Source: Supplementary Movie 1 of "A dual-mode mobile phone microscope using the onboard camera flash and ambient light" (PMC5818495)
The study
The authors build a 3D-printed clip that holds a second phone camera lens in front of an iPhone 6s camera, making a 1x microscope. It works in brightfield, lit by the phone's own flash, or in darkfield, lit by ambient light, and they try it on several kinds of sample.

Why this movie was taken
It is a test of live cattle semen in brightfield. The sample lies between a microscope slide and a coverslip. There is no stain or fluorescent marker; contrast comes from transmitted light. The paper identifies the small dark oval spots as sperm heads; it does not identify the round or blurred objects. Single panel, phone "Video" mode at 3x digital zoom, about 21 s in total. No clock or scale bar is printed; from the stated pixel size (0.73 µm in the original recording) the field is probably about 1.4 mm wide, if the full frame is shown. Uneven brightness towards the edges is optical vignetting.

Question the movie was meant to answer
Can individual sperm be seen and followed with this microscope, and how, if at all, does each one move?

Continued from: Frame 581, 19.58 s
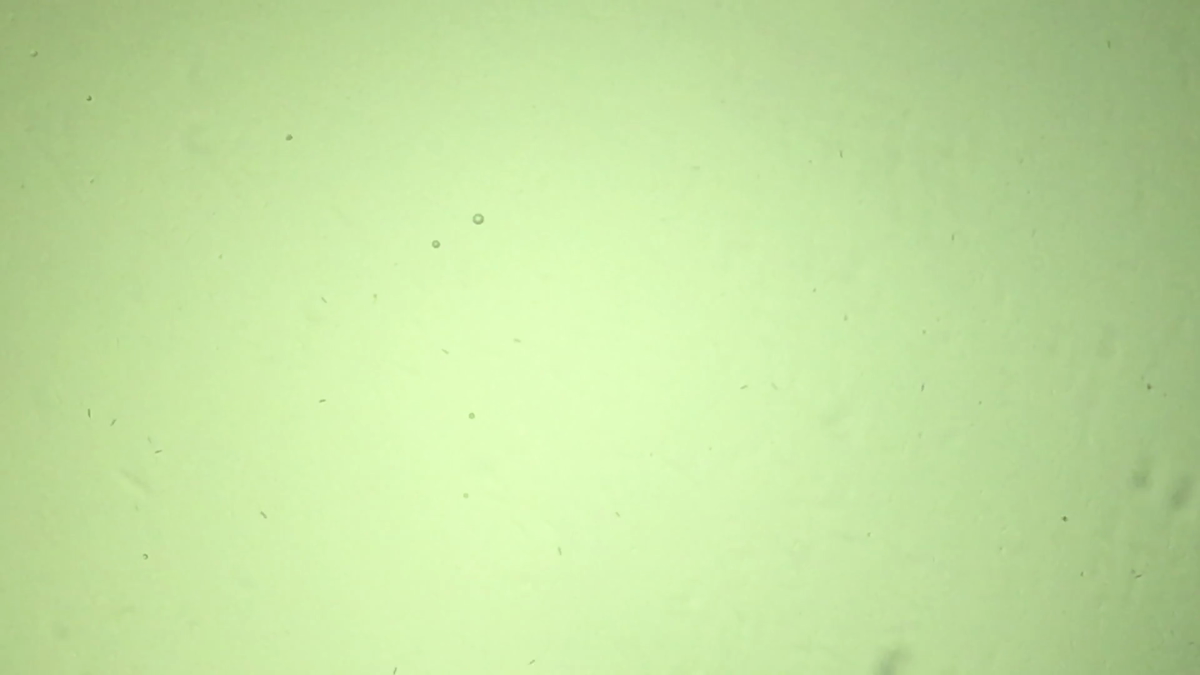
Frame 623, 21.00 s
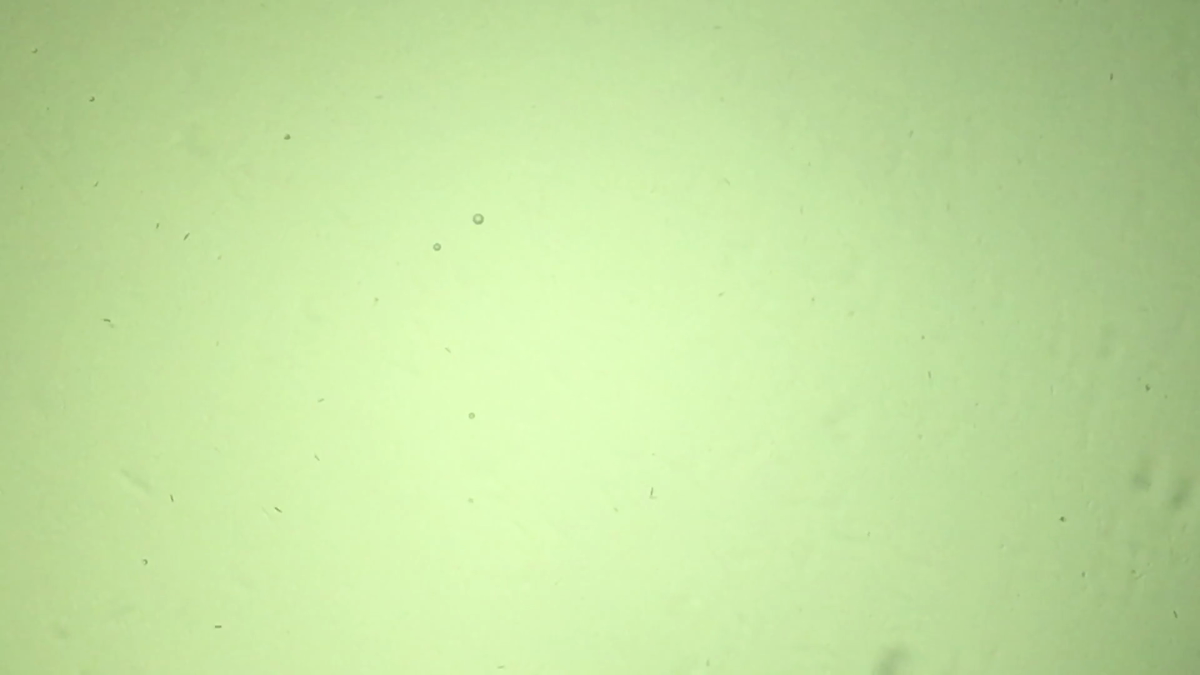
To the end, sperm are rolling onward, curving, creeping or held. On the right side, a near-vertical head flashes at 19.58 s, some 20 µm further along its axis at about 20.3 s, and about 14 µm beyond and fainter near 20.8 s; earlier flashes back to about 16.8 s lie on the same straight line, so this is one rolling swimmer at 25–30 µm/s. Below centre, a cell first picked up near 12.4 s is still flashing onward at about 35 µm/s. Near the upper edge, a steadily visible head sweeps round a curve at some 45 µm/s.

Two lingering cells on the right, about 90 µm apart, behave differently: one shifts roughly 9 µm by 19.82 s, then nearly stops, while the other creeps about 8 µm in another direction. Brief weak beating or a passing wake fits better than shared flow.

Toward the lower left, the slanted head keeps its place until about 20.4 s, then pales to a thin faint line that stays there until at least 20.9 s, as a held cell turning its head would. A second, similarly tilted head flashes about 17 µm away at 20.39 s, while the first is still dark, and again by 21.00 s, so it is a neighbour and not the same cell released.

Individual heads are therefore visible and many swimmers can be followed. Without resolved tails, many immobile cells cannot be called dead.

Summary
Bull sperm swim when ATP-powered dynein bends the flagellum and drives the head forward, usually with rolling (known from other work). Tails are unresolved here, so beating is inferred from head movement.

Three behaviours run throughout. Many heads flash dark about every 0.3–0.8 s and advance along their own axes on nearly straight lines; these are probably rolling swimmers, dark when the flattened head is edge-on. About 65 could be followed for roughly 1–10 s each, at a median of about 30 µm/s (mostly 16–41). Fewer heads stay visible and curve, typically at 20–50 µm/s on radii of about 15–60 µm; one near the upper edge nearly closed a circle between 0.00 and 4.25 s. The third set stays put or creeps, and some of these heads pale and darken in place, probably as held live cells turn.

Until about 12 s most rolling cells headed one general way; later the headings were mixed. Lingering spots crept in that same direction, several by 30–50 µm in all and fastest at first (about 2 µm/s), while the ringed body stayed.

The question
The movie answers this largely. Individual sperm heads can be seen in every frame, and many swimmers can be followed once successive flashes are linked; the lower-left cell at 10.74–13.57 s, the curving cell at 15.94–16.68 s and the below-centre cell from 12.4 to 20.9 s show it well. Rolling cells go straight, steadily visible cells curve, and others creep, rock or stay put.

The motile fraction remains unknown, because pale or deeper cells are missed and some lingering spots may not be sperm. Immobile heads cannot be called dead, because tails are unresolved. Speeds also depend on the estimated scale.

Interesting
Flashing goes with straight paths and steady visibility usually goes with curved ones. This matches bovine sperm in other work, where rolling cancels an asymmetric beat and non-rolling cells circle (PMC8387022). Confidence is moderate to high; linking favours regular paths, though a search for flashing cells on tight curves found none. High-speed recording of head and tail would test it.

The swimmers are slow: bull sperm averaged about 100 µm/s in bulk fluid and 59 µm/s when confined to glass elsewhere (PMC4667638). Cool temperature, ageing or drag at the glass could slow them. Confidence in the slowness is moderate, since the scale is estimated. Filming the same sample at room temperature and 37 °C with a stage scale would help.

The early shared heading is unexplained. Flow after loading could have oriented cells, but sperm usually turn upstream along walls (PMC4031982), and these went the way the spots crept. Confidence in the bias is high, in its cause low. Tracer beads, a sealed chamber and a rotated slide would separate flow from orientation.

